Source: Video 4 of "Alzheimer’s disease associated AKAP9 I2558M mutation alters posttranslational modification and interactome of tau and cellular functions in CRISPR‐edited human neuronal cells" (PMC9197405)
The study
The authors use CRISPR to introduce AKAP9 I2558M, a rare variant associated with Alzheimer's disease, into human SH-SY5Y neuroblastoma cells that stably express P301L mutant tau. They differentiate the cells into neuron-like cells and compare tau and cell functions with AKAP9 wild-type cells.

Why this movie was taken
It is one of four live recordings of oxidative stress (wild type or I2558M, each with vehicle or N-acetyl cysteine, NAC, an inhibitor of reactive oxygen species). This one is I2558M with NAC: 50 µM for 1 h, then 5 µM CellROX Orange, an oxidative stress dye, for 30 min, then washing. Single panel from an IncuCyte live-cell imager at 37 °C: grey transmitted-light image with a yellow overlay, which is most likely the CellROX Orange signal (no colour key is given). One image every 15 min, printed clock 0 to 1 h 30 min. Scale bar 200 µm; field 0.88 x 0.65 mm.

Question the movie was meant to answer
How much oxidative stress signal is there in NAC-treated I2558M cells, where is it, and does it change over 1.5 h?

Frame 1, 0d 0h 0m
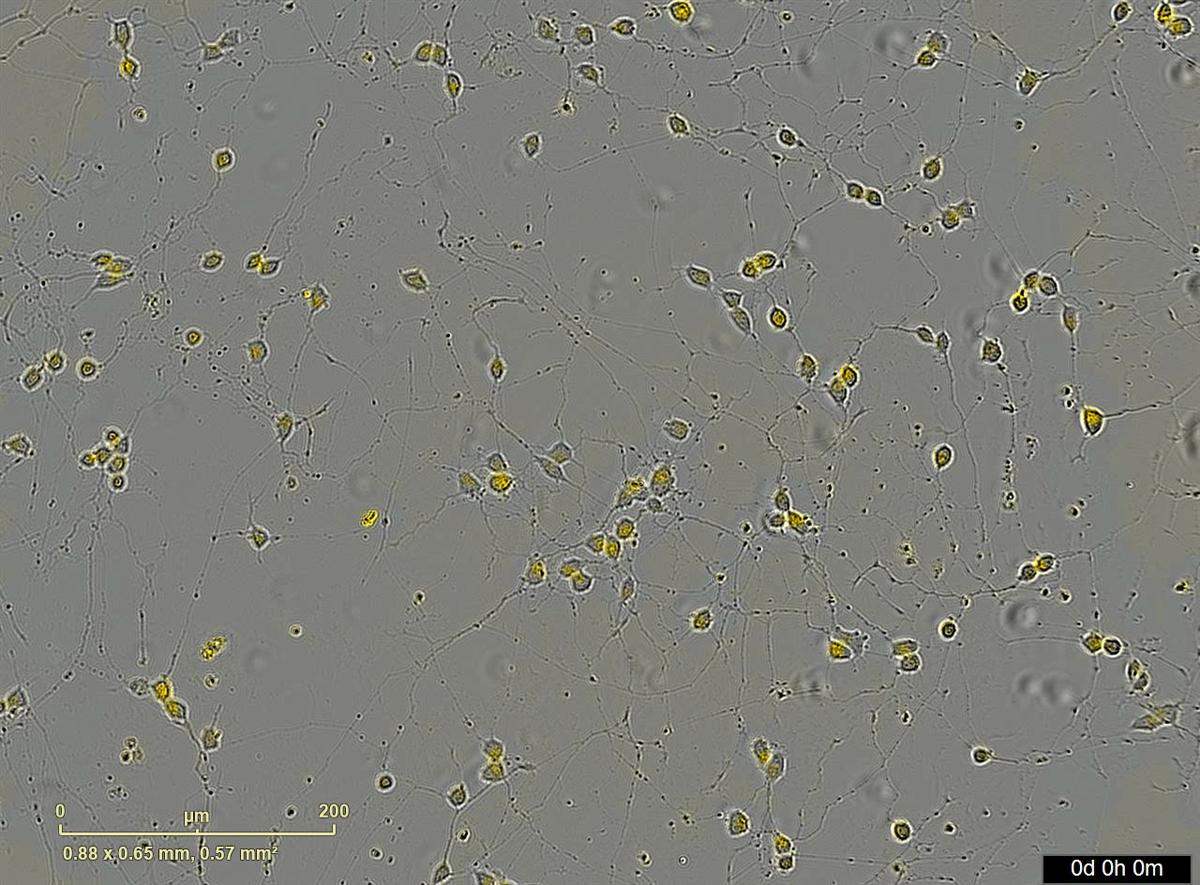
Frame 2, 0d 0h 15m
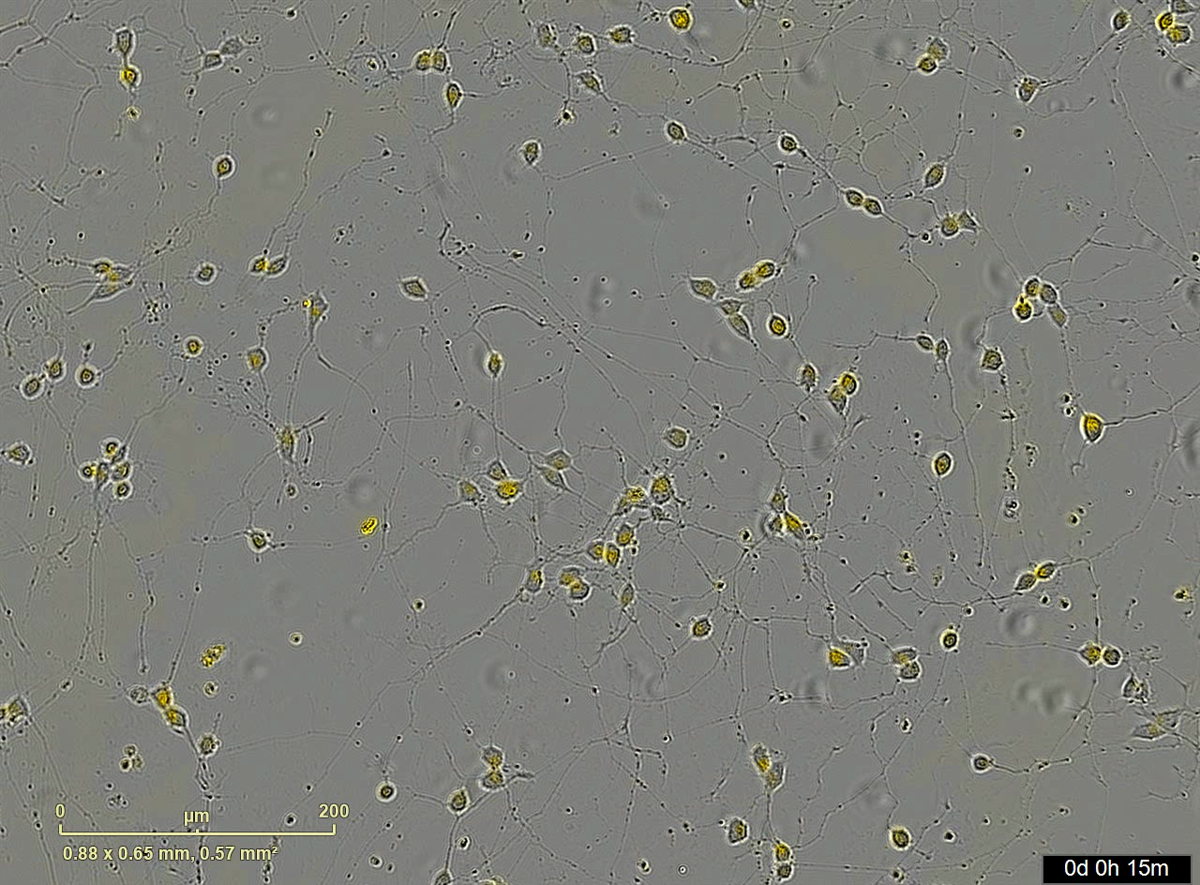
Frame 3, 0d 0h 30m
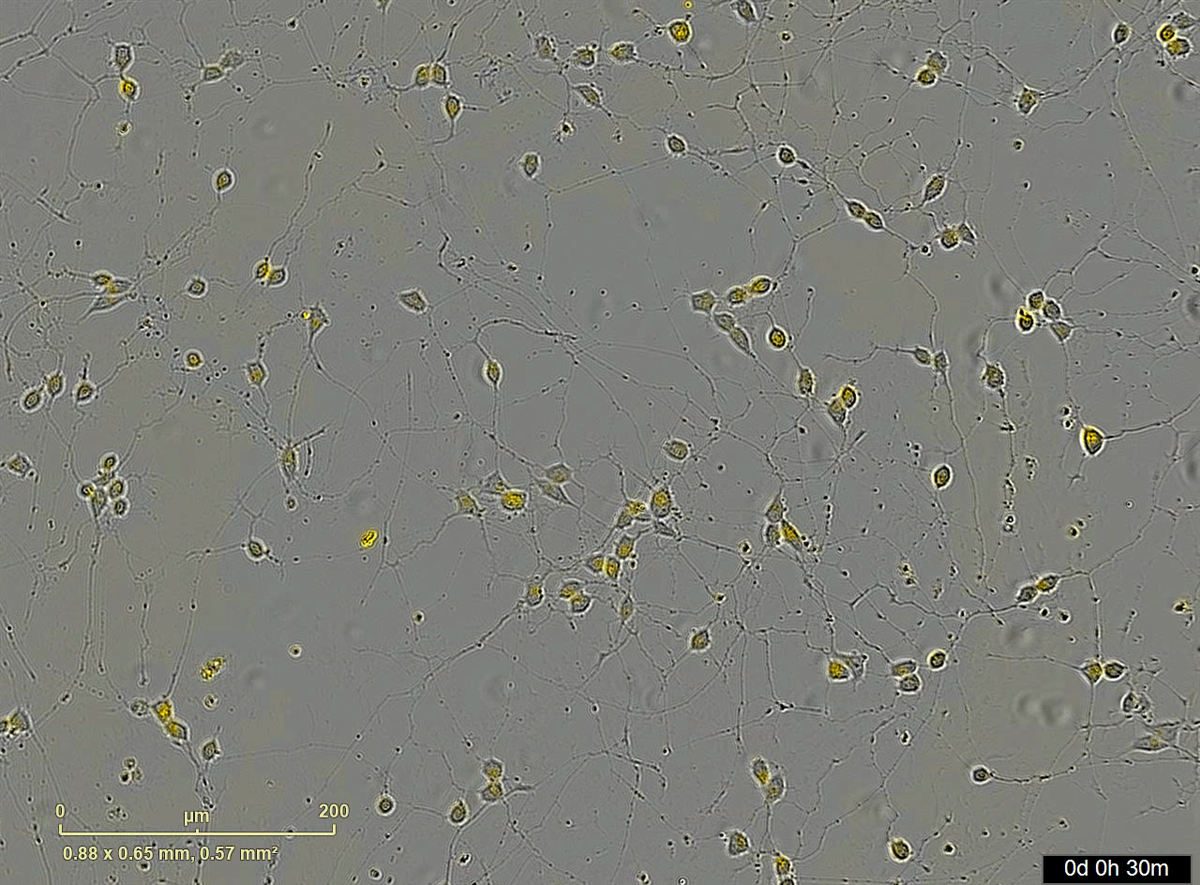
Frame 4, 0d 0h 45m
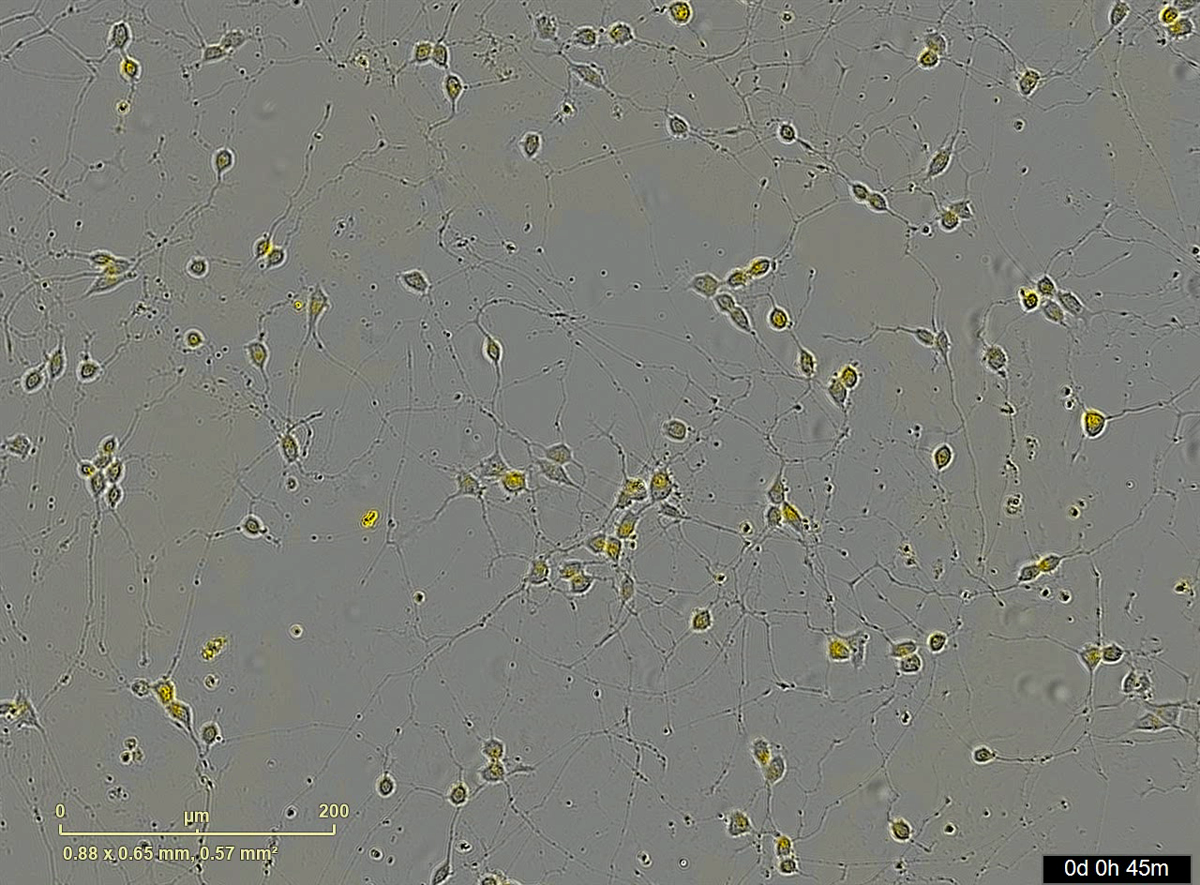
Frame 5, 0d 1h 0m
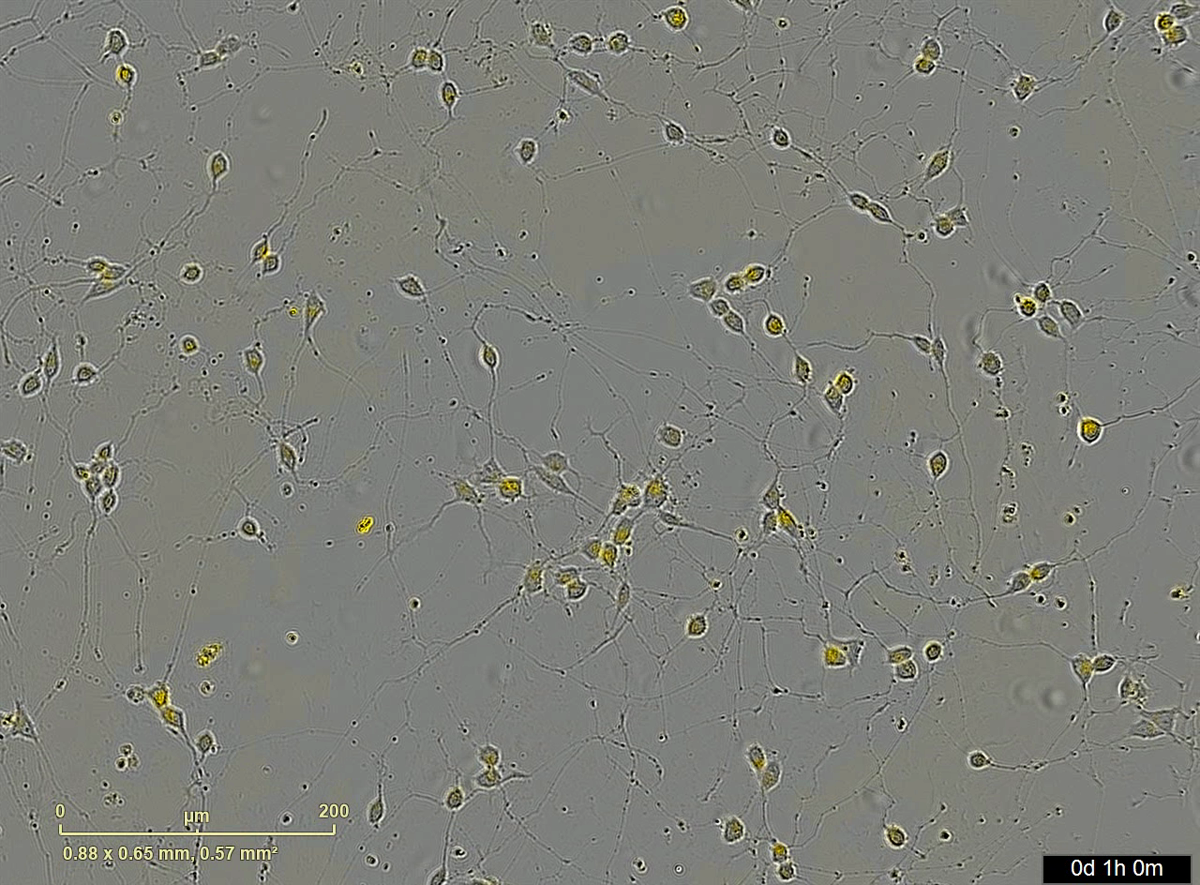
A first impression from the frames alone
A weakly labelled cell probably shuttles out and back along one process, in discrete moves. Seen: a weakly labelled soma below the cluster joins it by 15 min, trailing a process toward the triangular neuron. The cluster loosens between 45 min and 1 h. A weakly labelled soma then moves about 25 µm back toward that neuron in one 15 min interval, still joined to the cluster by a process, and nearly stops by 1 h 30 min. Known: migrating neurons can move their soma in jumps along a leading process, and nucleus-centrosome coupling contributes. Inference: this is one cell reversing on a persistent track. Bidirectional soma translocation in a differentiated, P301L tau and AKAP9 I2558M cell is notable because AKAP9 is a centrosomal and Golgi scaffold. Identity is uncertain because two similar pale cells mix in the cluster, and neurite tension or recoil after release of adhesion could move the soma passively.

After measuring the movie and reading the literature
One nerve-like cell reverses along its process
One nerve-like cell moved about 14 µm into a small group of cells, waited, then went about 26 µm back out along a thin process within 15 minutes and stopped, which could be either ordinary stop-and-go movement or a pull from its stretched processes, and which cannot be linked to the AKAP9 variant.

Stated first: the tests that would show why the cell moved (nuclear and centrosomal labels, faster frames, cutting the process, drugs) cannot be run on this file. A count of reversals by genotype was attempted and failed its positive control. What follows is one event in one cell.

The movement is real. After removing a whole-field stage drift of up to 20 px, a pale soma below the cluster moves 13-14 µm up into it in the first 15 min, makes steps of 3-7 µm for 45 min, then moves 26 µm toward the triangular neuron between 1 h and 1 h 15 min and nearly stops. The triangular neuron stays in place. The cell overshoots: it ends 25 µm from its start, 54 rather than 73 µm from that neuron.

Two pale cells touch in the cluster, and distance alone does not tell them apart at the critical step (no swap 5.9 + 16.3 µm, swap 8.8 + 16.1 µm). The dye does: the moving cell reads 42 then 38, whereas the other reads 11. I hold one cell as about 92% likely.

The cause is open. Stop-and-go migration along a process fits the pauses. So does tension: the bend at the soma between the cluster and the triangular neuron falls steadily from 65 to 7 degrees, beginning before the jump, as when a released soma settles between two anchors. The first move, which raised the bend, argues for some active component. I put the two at even odds. "Discrete" is limited by the 15 min interval.

Nothing ties the event to AKAP9. Six chosen wild-type somata moved 12-29 µm net, but with steps of at most 11 µm, so A's 26 µm is the largest single step measured. These cells were picked by eye, and the difference has no statistical meaning. One further cell in the same movie goes out and back (path 23 µm, net 2 µm); none was noticed among the locations viewed in the other three movies.

The paper uses these movies for CellROX intensity only (Figure 7); supplement legends found describe no live imaging. The nearest known work shows migrating mouse interneurons reversing and gliding back and forth in short chains. What remains new is only the cell type, in one cell, so interest is low.

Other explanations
1. Passive tension or recoil after release (about 50%). For: bend 56-65 degrees falls to 7; loosening precedes the jump; the soma stops once nearly in line. Against: the first move was into the cluster and raised the bend (56 to 65 degrees); the process is not visibly taut in f2-f5. Not excluded.
2. Identity swap (about 8%). For: A and B touch; linking distances are equal within error. Against: yellow spot stays with A (42 to 38, not 11).
3. Drift, focus or duplicate frame (<1%): drift removed, debris and triangular neuron fixed, only f8 duplicated.
4. Floating or dead body (<2%): flat polygonal soma with tapering processes at both ends. No fixed or dead control was tracked.
5. AKAP9, tau or NAC effect (<5%): 6 chosen wild-type somata also translocate, but their largest step, 11 µm, is smaller than A's 26 µm. With hand-picked cells that difference cannot be interpreted either way.

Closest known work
Nearest: PMC4522564 (passages opened): mouse cortical interneurons (MGE cells) on laminin form short chains with small forward and backward gliding movements; on N-cadherin they reverse polarity often, with alternating forward and backward nuclear movement. Same: soma reversal, also among aggregated cells. Differs: primary mouse cells, centrosome imaged, many cells. Left as new: only the cell type (differentiated SH-SY5Y), in one cell.
PMC10695954 (passages opened): polarity reversals when a new leading process is chosen at the soma and the old one retracts.
PMC7490296 (passages opened): review; leading-process tension and lower soma adhesion drive saltatory translocation, covering both rivals.
PMC3062553 (passages opened): discrete soma translocations about every 20 min in SVZa neurons.
PMC3847106 (passages opened): SH-SY5Y differentiation for adhesion and migration; no single-soma reversal in passages read.
PMC11790904 and PMC5837996 (abstracts only): membrane tension in soma translocation; AKAP450 in T-cell migration.

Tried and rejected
Two automatic peak-linking trackers over all four movies gave many false 20-40 µm steps in crowded fields. A vanished/appeared-peak screen failed its positive control: it missed cell A because cluster peaks merge, and it caught scale-bar text. All these counts were discarded, so no reversal or jump frequency by genotype exists. Colour overlays then chose somata for strips and semi-manual measurement; this selection is biased to movers. Linking by distance did not settle identity. My first preference for active migration (60:40) was lowered to even after the collinearity test.

